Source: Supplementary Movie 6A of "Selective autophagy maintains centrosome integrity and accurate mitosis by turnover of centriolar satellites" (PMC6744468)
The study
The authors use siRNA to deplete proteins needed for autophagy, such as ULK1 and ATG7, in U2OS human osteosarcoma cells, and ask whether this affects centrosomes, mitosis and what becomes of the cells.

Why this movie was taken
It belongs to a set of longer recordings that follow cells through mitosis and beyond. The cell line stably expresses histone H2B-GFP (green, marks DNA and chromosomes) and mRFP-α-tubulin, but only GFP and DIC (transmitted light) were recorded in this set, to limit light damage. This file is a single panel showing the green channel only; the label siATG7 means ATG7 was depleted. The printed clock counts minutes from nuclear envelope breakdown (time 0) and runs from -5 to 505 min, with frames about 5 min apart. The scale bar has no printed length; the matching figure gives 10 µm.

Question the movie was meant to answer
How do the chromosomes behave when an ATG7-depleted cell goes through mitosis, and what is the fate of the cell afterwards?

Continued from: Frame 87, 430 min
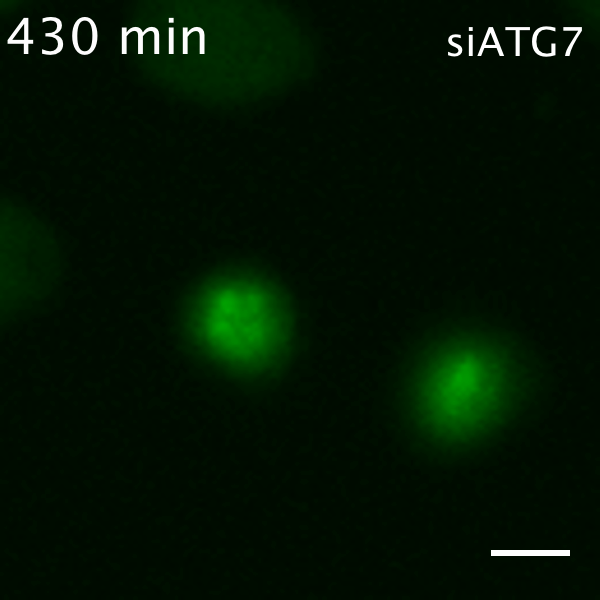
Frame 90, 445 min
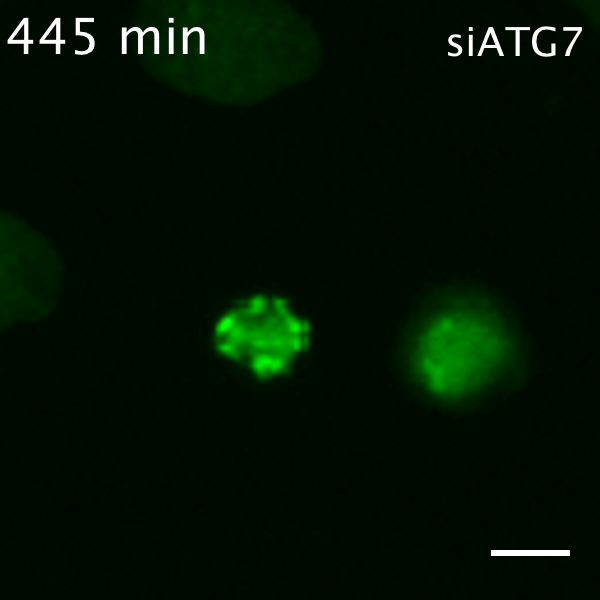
The nearer daughter's nucleus now looks strongly apoptotic, as its chromatin condenses against the nuclear edge and then breaks into clumps. At 435 min H2B-GFP forms a bright rim with internal folds; by 445 min the rim has become a chain of bright knobs around a dimmer interior, about 11–12 µm across. In other apoptotic nuclei, a chromatin ring turns into a beaded necklace as DNase activity cuts the DNA, before the nucleus separates into bodies. No separate bodies are visible yet, and premature mitotic condensation remains a less likely alternative.

The sister keeps its lobes: at 440 min a rimmed lobe about 7 µm wide abuts a larger one, before both blur again. It sharpens while the neighbouring nuclei blur, supporting its being raised in a rounded cell, and it drifts about 5 µm, probably through contraction or loosened adhesion. The nearer nucleus is sharp alongside the neighbours, so it sits lower. Its cell is nevertheless still a round, refractile body with knobbly edges in the transmitted-light recording, like its sister, so both remain contracted.

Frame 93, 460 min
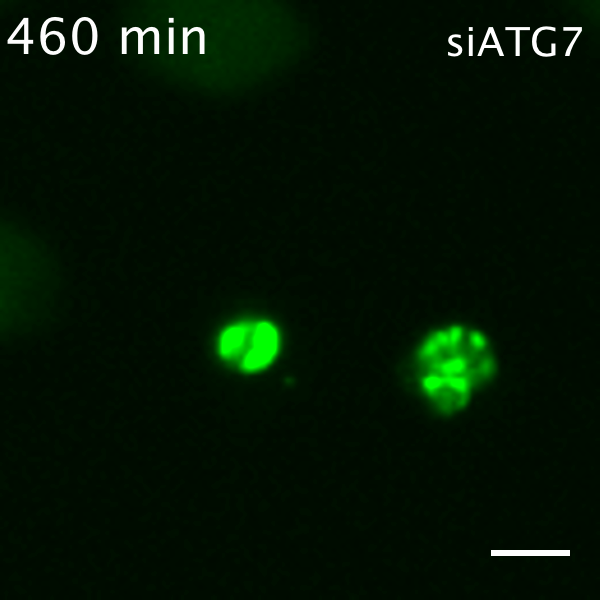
Both daughters are now almost certainly dying by apoptosis, with the sister following the nearer one through the same chromatin changes roughly 15 min later. The nearer nucleus shrinks from about 12 to 9 µm by 455 min as its knobs thicken into peripheral blocks. By 460 min these have merged into two smooth, very bright masses within about 8 µm. Chromosomes would not fuse this way, so premature mitosis is now very unlikely. In other apoptotic nuclei, rim, beads and then collapse follow in this order as DNA is cut and nuclear structure is lost; cell shrinkage probably packs the chromatin further.

The sister shows three lobes with bright rims and dim interiors at 450 min, and by 460 min its chromatin has broken into discrete clumps, though the smallest lobe remains dimmer.

The cell bodies now diverge. In the transmitted-light recording the nearer daughter, round and refractile until 450 min, loses that brightness from 455 min, and by 460 min its interior shows through; its membrane is probably starting to fail. The sister stays round and bright. The faint speck beside the nearer nucleus could be the earlier micronucleus or a shed fragment.

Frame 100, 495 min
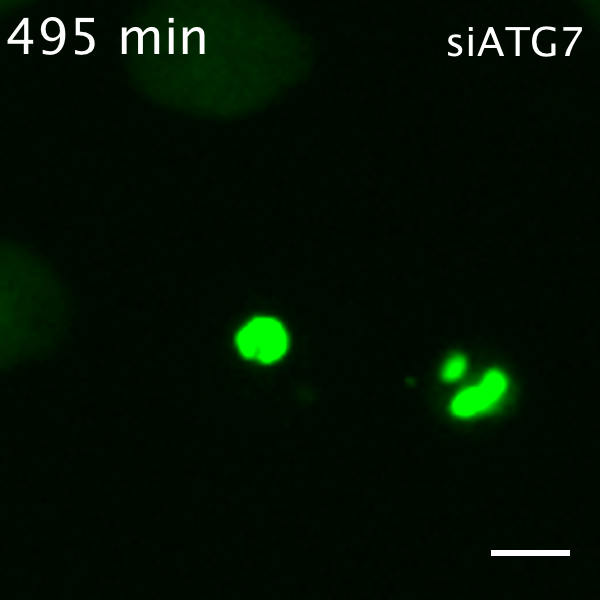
Both daughters reach the terminal stage of apoptotic nuclear collapse, so the delayed mitosis ends in the death of both its products. The nearer nucleus finishes first: by 465 min its two masses have joined into one smooth, notched ball about 7 µm across, which then barely changes for 30 min. The sister's many clumps coalesce between 465 and 480 min into a two-lobed mass and a separate body about 3–4 µm long, keeping the lag of roughly 15–20 min. Its early lobes may have collapsed individually.

In other apoptotic cells, DNA cutting and loss of lamina and chromatin scaffolding let chromatin pack into such smooth bodies; the lasting stillness suggests this is near its end. In the transmitted-light recording the nearer cell has become a flat, low-contrast remnant around its ball from 465 min, so it has probably lysed after apoptosis. The sister is still one round, refractile body, so its chromatin bodies share a single corpse.

H2B-GFP stays concentrated rather than dispersing. Faint specks persist near both nuclei, while neighbouring nuclei stay intact. This fits lineage-specific damage, but one cell cannot establish that ATG7 loss caused it.

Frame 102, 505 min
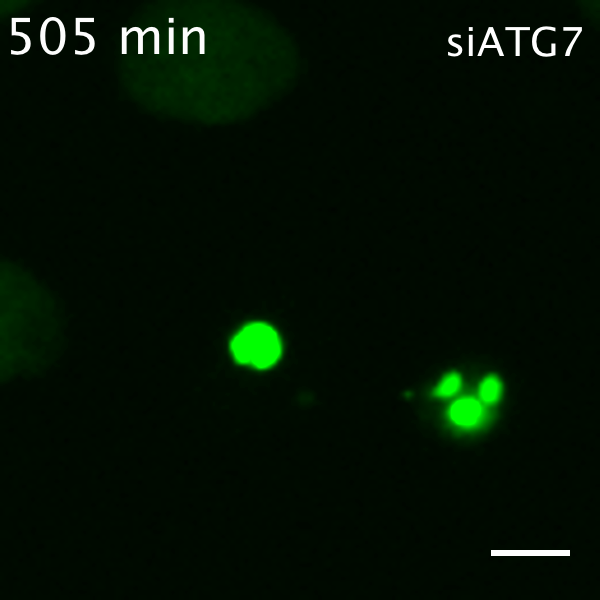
The sister daughter's chromatin now shows most clearly as three bodies, as expected in late apoptosis. By 505 min the two-lobed mass reads as one body about 4–5 µm across and a smaller one of 3–4 µm, beside the third, although the signal between the first two does not fall to background. The same waist was visible at 490 min and less marked at 495–500 min. They were therefore probably touching bodies that the turning corpse now shows side by side, rather than a fresh split. Three bodies match the three lobes seen at 425 and 450 min, supporting my guess that each lobe collapsed individually. They remain within about 9 µm, and in transmitted light the sister is still one round body, so its cell has not fragmented.

The nearer nucleus stays a notched ball of about 7 µm in a flat, lysed-looking remnant, and neighbouring nuclei stay intact.

This ATG7-depleted cell thus spent about four hours in mitosis, divided its H2B-GFP equally but with probable small errors, and lost both daughters. In other work, U2OS cells arrested longer in mitosis die more often after release (PMC4389791). Pole number and ATG7 causality need tubulin or centrosome imaging, controls and more cells.

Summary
Mitosis links chromosome attachment to cyclin B destruction, so a cell that cannot attach all its chromosomes waits. This U2OS cell entered mitosis from a cleft nucleus (−5 min) and condensed its chromosomes by 5 min. It then stayed in mitosis for about four hours, probably because the spindle checkpoint was restraining APC/C. Its chromosomes kept rearranging in a mass about 15 µm across, gathered briefly into a dense band at 110 min, and loosened slightly after 160 min. Between 240 and 265 min two chromatin sets separated along a steeply tilted axis, the cell cleaved, and the chromatin decondensed by 300 min. The daughters carried equal total H2B-GFP, but their nuclei were irregular, one with a hole, and small H2B-positive bodies lay nearby, suggesting minor missegregation.

Both nuclei stayed in interphase until about 405 min. The nearer one buckled by 415 min and its sister by 425 min, when both cells were round. Rimmed, then clumped chromatin followed, and by 505 min one was a smooth ball about 7 µm across and the other three compact bodies. Neighbouring nuclei stayed intact. This sequence strongly fits apoptosis, although no caspase reporter was recorded.

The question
In this cell, chromosomes condense, wait about four hours, separate into two sets and form irregular nuclei; both daughters then die, almost certainly by apoptosis. The movie answers clearly for fate and prolonged mitosis (95, 160 and 230 min for the arrest; 245–265 min for separation; 415–505 min for death). The study's scrambled-siRNA control cell forms a plate by 10–15 min and divides by 55 min. It is open whether alignment failed here, because a tilted or face-on plate would look like a clumpy disc. Segregation is answered in part: the two nuclei match within about 4% in total H2B-GFP, so a large third set or gross imbalance is unlikely. The specks at 290–335 min, each about 0.5% of a nucleus, suggest small errors. Transmitted light of the same cell shows cleavage at 245 min. Spindle poles are unseen, and one cell cannot show that ATG7 loss was the cause.

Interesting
1. The sisters begin collapsing about 10 min apart and their chromatin stages differ by 15–20 min. Yet the nearer cell loses its refractile body by 460–465 min, while the sister is still round at 505 min. Shared damage from the arrest could start a common timer; longer-arrested U2OS cells die more readily after release (PMC4389791). The timing is clear; the cause is a guess. Caspase, DNA-damage and membrane-integrity reporters, comparing sister with unrelated pairs, would test it.

2. The mother nucleus was already cleft before mitosis. It may carry extra DNA or centrosomes from an earlier failed division, so the arrest might reflect inherited history. The shape is clear, but its meaning is uncertain. Tracking lineages from siRNA addition with centrin and DNA-content measurements would help.

3. The nearer daughter's nucleus re-formed with a hole, while the sister had three lobes by 425 min and three bodies by 505 min. Nuclear shape at mitotic exit might reflect spindle geometry, and lobes might direct later fragmentation. I am moderately confident about the lobe-to-body match, less about the hole, since control daughters are also notched at first. Three-dimensional imaging of lamin, tubulin and centrosomes could test both.

